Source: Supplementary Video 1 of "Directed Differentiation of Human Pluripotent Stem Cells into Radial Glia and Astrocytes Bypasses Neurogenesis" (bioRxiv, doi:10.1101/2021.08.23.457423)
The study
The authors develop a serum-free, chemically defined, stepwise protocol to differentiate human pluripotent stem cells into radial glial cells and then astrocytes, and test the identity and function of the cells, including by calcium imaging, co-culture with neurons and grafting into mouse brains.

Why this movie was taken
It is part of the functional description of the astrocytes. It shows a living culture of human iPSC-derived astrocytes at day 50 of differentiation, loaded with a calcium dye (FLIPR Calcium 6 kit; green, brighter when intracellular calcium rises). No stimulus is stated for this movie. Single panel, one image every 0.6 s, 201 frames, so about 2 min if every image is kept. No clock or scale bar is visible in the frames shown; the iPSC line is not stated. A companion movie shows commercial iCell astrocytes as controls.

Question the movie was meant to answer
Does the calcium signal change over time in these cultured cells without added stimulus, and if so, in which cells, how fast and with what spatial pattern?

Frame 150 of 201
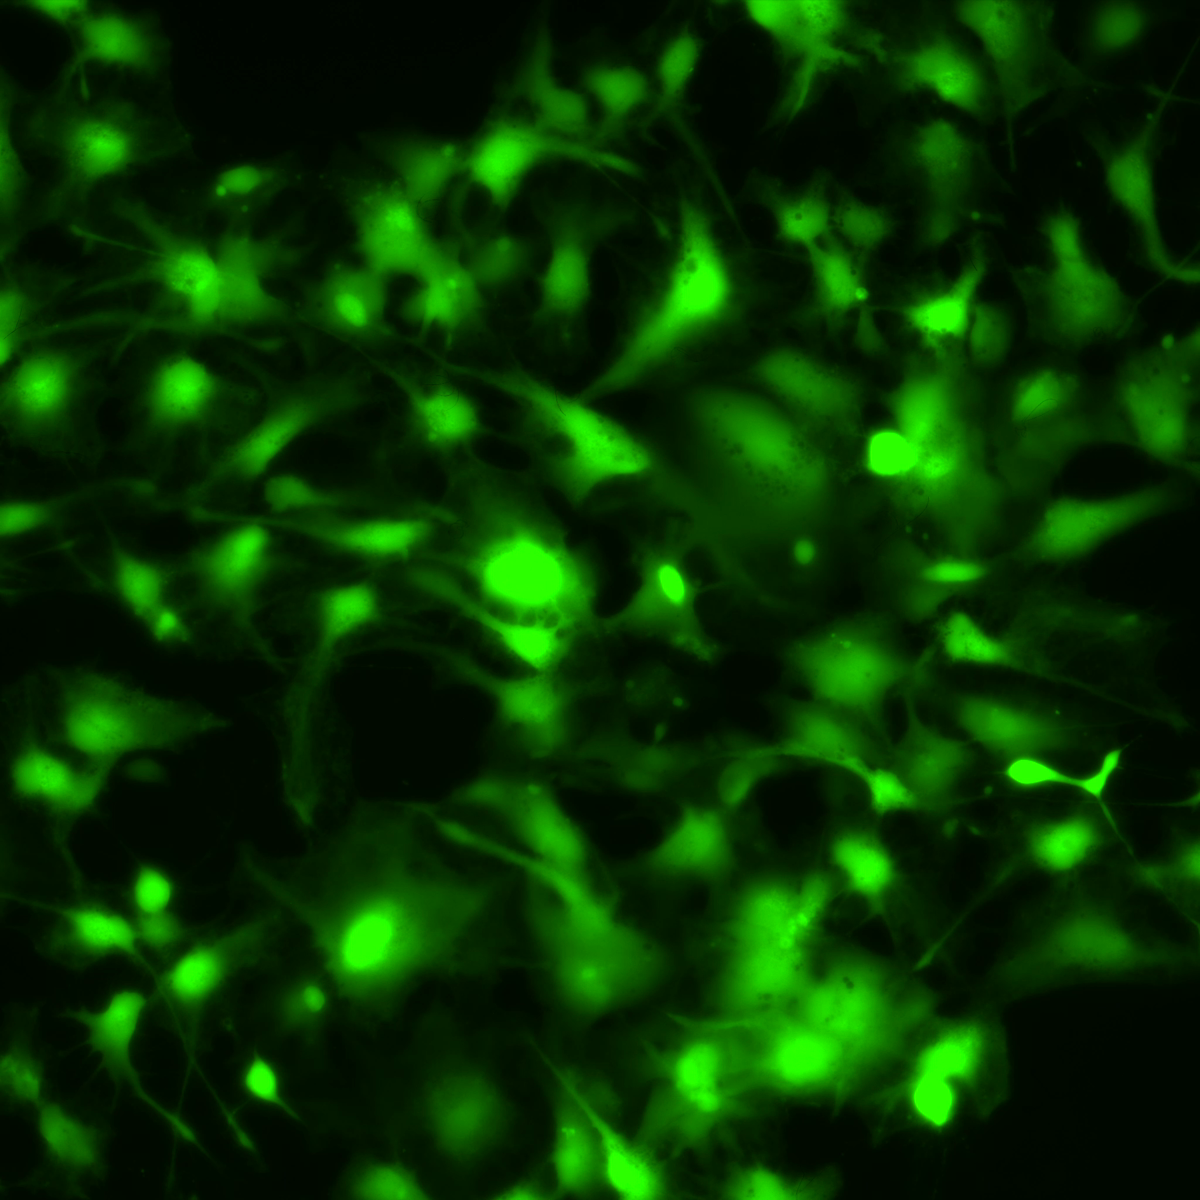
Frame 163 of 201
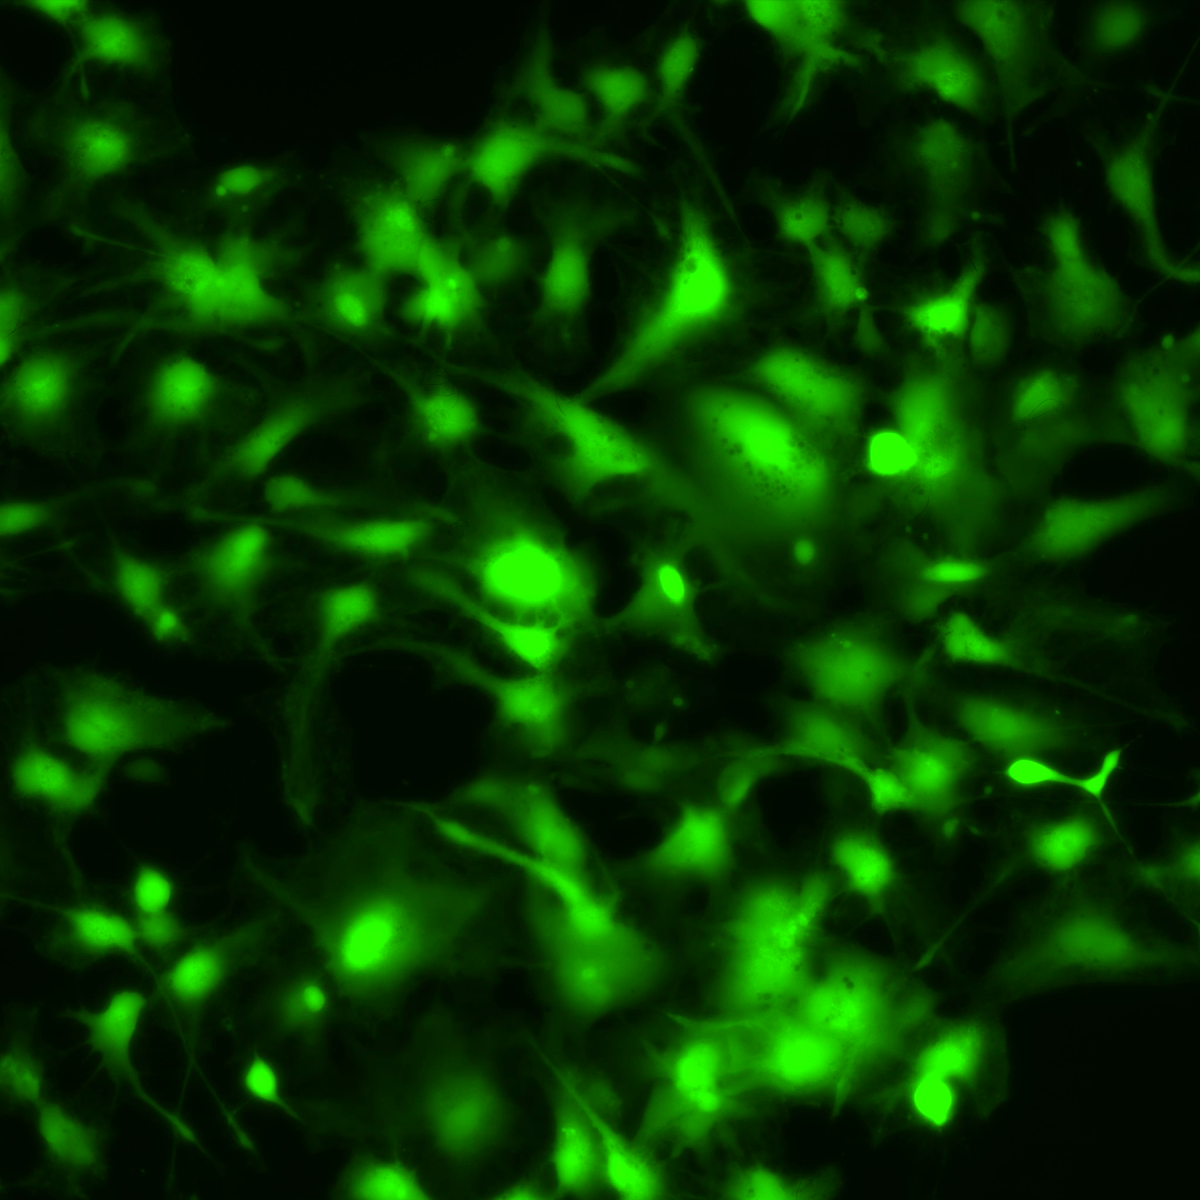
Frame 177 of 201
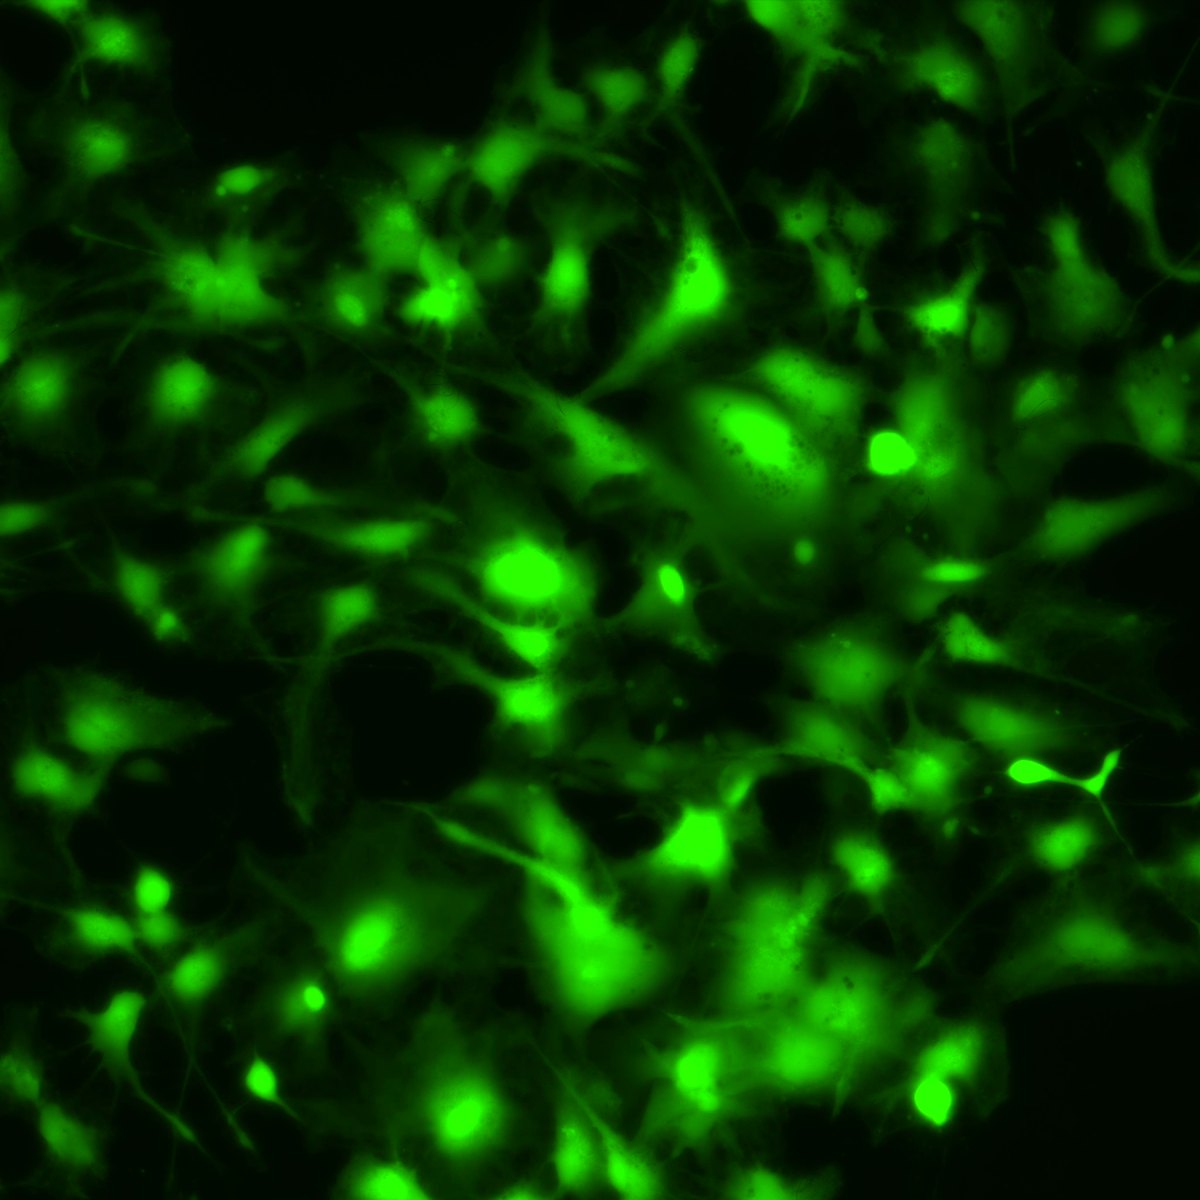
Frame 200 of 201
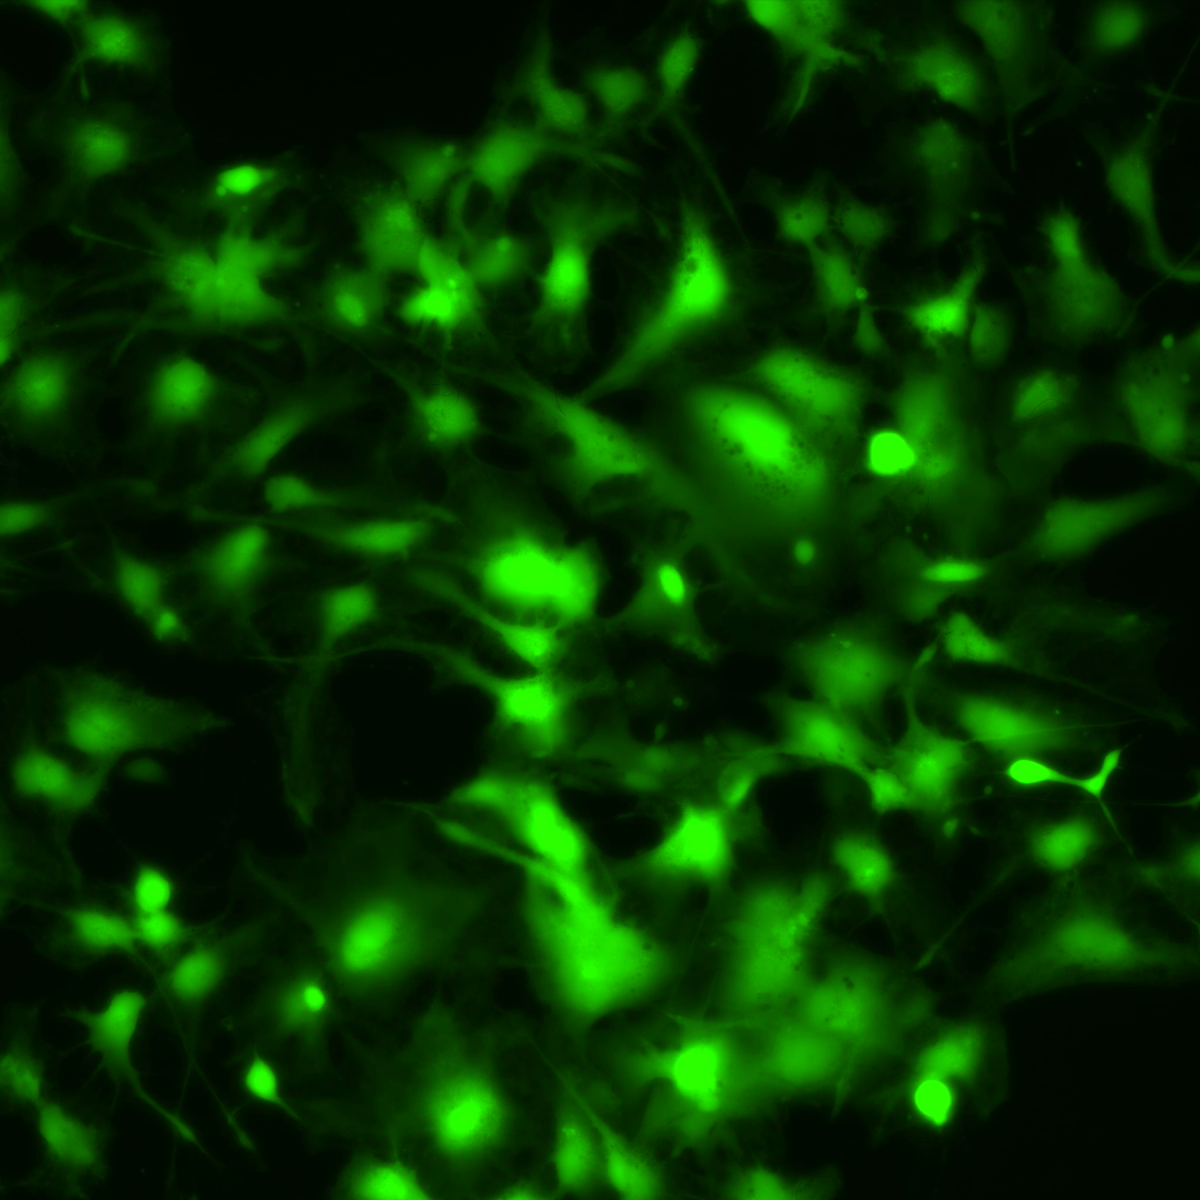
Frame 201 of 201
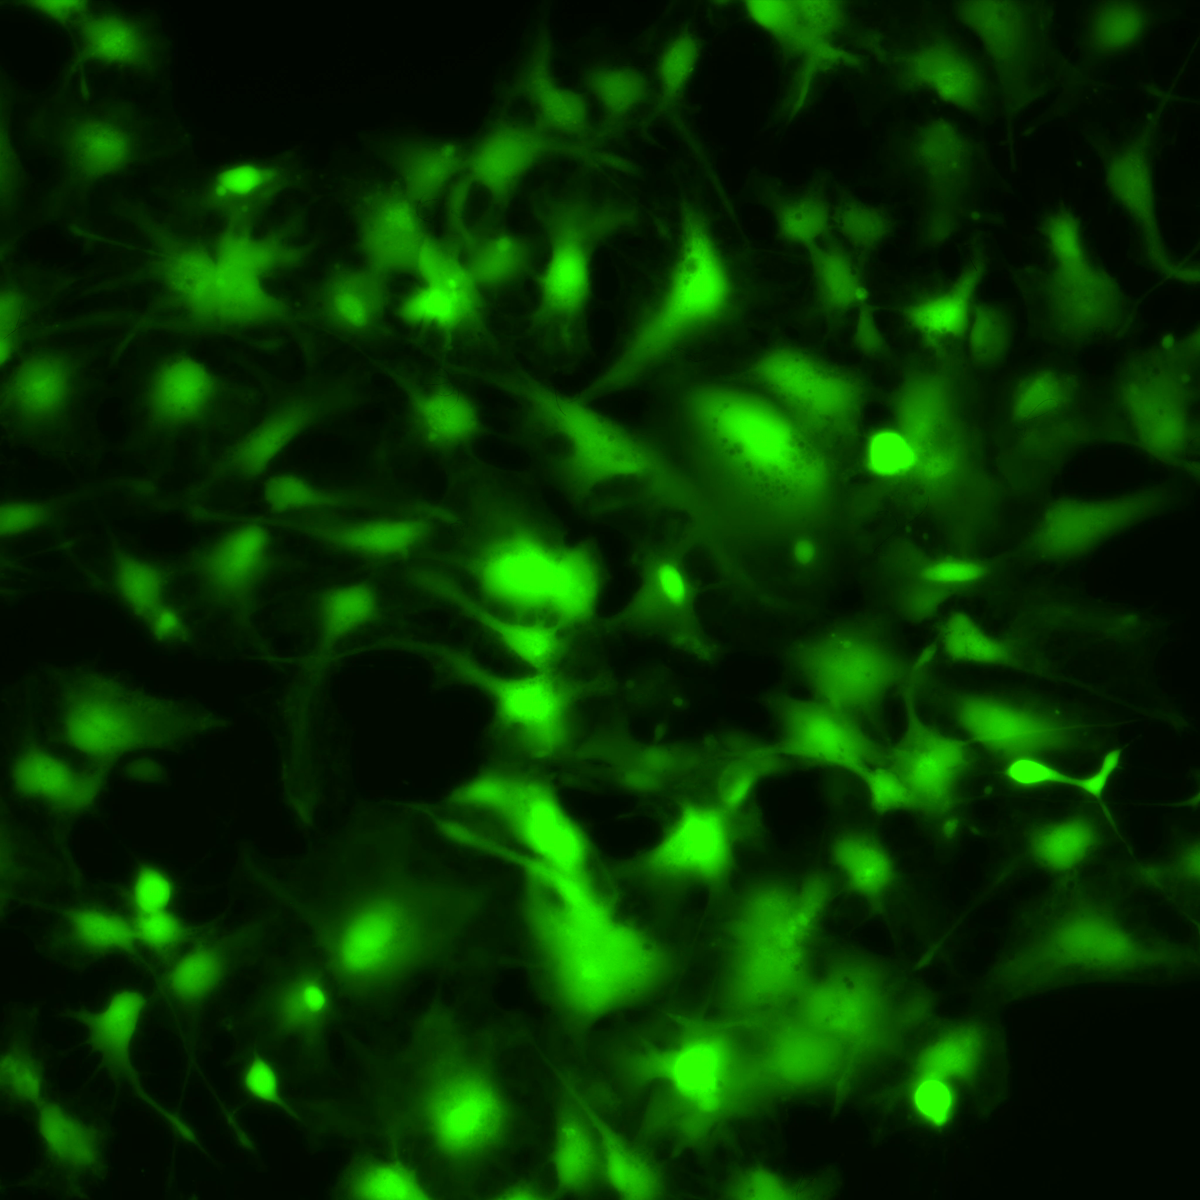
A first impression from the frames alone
A long process brightens first, and the broad cell under it seems to fill from the crossing point toward the rest of the soma. Seen: the process brightens by frames 155-161. Its end over the broad cell is then the brightest part of that cell (about frames 166-172), and the rest of the soma becomes bright over frames 172-189. The broad cell's half-rise is about 6-7 s after the process. Inference: this is the best candidate here for a signal entering a cell at a contact site, by IP3 through gap junctions or local ATP. It could equally be one cell whose own process leads its soma, or simple addition of light where two cells overlap.

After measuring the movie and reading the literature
Broad cell does not fill from crossing
In the one pair of overlapping cells examined, a thin process brightens several seconds before the broad cell under it, but the broad cell then brightens from left to right within about two seconds rather than outward from where the process crosses it.

First, what cannot be tested: the movie has no membrane label and no blocker, so neither cell boundaries nor any signal between the two cells can be shown. The crossing itself saturates. Everything below concerns one pair of cells.

The reader saw a long process brighten over a broad astrocyte, then the broad cell seem to fill from the crossing. The order is right. The distal process half-rises at frame 152.6-152.8, its neck at about 158, and the compact body it runs into rises most steeply at 162. The broad cell follows at about 169-174. At 0.6 s per frame, it trails the neck by about 7 s and the distal process by about 11 s. Drift in this window is 0.1 px or less.

The bright spot that looks like the first-filled part of the broad cell appears to be the end of the process cell. It is continuous with the process and shares the neck's footprint in a fit of local time courses. That they are one cell is inferred.

Filling from the crossing fails the reader's own test, though not cleanly. With each pixel normalised to its own baseline and outliers removed, distance from the crossing explains 8% of the timing variance across 9,823 pixels; a sweep from beyond the lower left edge to the right explains 81%. Five of 11 sectors around the crossing are delayed outward by 0.8 frames or more per 50 px, which counts against me; two are weakly outward, two flat and two reversed. Synthetic radial filling at 20-40 px per frame gave 1.3-2.5 frames in every direction measured; only 3 of 11 real sectors reach that. The left part rises within 0.7 s (5-95% range). Entry hidden inside the excluded band round the process remains possible.

In the control movie, 1 of 4 regions viewed has an early wedge and then a broad neighbour 5 s later, and there too the neighbour's timing does not fit spread from the wedge. So sequential rises in touching cells do recur, but I found no case of contact-point filling.

Whether one cell triggers the other is open. Other cells rise in the same window, and two neighbour-synchrony tests disagree.

The source paper says only that slow spontaneous transients spread across the culture; Fig. 4l plots averaged stimulated responses. The nearest paper opened, PMC5640625, already dissects gap-junction and ATP waves in cultured astrocytes, and process-before-soma spread is described in vivo. What is left is the timing of one cell pair, best read as overlapping cells with ordinary, separate calcium rises.

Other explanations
1. Wave entering at the crossing. For: order in time; 5 of 11 sectors outward. Against: R2 0.08 against 0.81 for a left-to-right sweep; 4 of 11 sectors flat or reversed; left slope negative. Entry elsewhere along the process is no better: slope with distance from the whole process is -0.32 on the left. Hidden entry inside the excluded band is not excluded. About 0.1.
2. The process cell triggers the broad cell by diffuse ATP or coupling, without a visible entry point. For: lag of 5-7 s behind the body and neck. Against or neutral: events at (691,843) frame 167 and (460,1100) frame 168, not visibly under the process, rise in the same window. Neighbour synchrony tests disagree: p below 0.0005 on over-split segments; none for spaced event peaks (70-110 px, 10 pairs, p=0.49), a weak test. Cannot be settled; about 0.25, and compatible with the best explanation.
3. One cell, process leading its own soma. Against: distinct footprints and the process already fading while the broad cell rises. No membrane label. About 0.07.
4. Order caused by saturation, drift or noise. Against: process and most broad-cell pixels unsaturated, drift 0.1 px. About 0.03.

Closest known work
Nearest opened: PMC5640625 (passages read), mechanically evoked waves in cultured rat astrocytes, by gap junctions nearby and ATP further out. Same: cell-to-cell delays in astrocyte culture. Differs: evoked, many cells, blockers used.
PMC11089000 (passages read): in mouse hippocampus in vivo, signals on average run from processes to soma over seconds. Same: process before body. Differs: in vivo, fine processes.
PMC3342170 (passages read): human NT2 astrocytes with spontaneous oscillations and evoked waves at 5.6 um/s reduced by carbenoxolone. Same: human stem-cell-line astrocytes. Differs: no contact-point timing in the passages read.
PMC9247335: abstract only, spontaneous waves in human hNT astrocytes.
Left as new: nothing beyond the timing of one cell pair.

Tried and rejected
My first draft said the left part rises all at once and cited three rays. The full 11-sector count was less clean, so the claim is now a left-to-right sweep. The first origin fit gave unstable slopes (8.2 frames per 50 px) from 406 outlier pixels near the overlap at the top; a check removed them and supersedes it for the main movie. Region D in a check was not re-run that way. The a check neighbour test (p below 0.0005 in both movies) was set aside because time binning may cut single cells into adjacent pieces; the replacement found no excess in the two nearest bands of either movie, but has few pairs, and one far band (250-400 px, Video 2) gave p=0.03. An early baseline (frames 119-139) moves the left half-rise to 169.3-169.7 by including spindle light and slow drift upward; near/far difference stays small. Red channel could not undo saturation. Video 2's brightness step near frames 152-154 was masked in the timing tests.

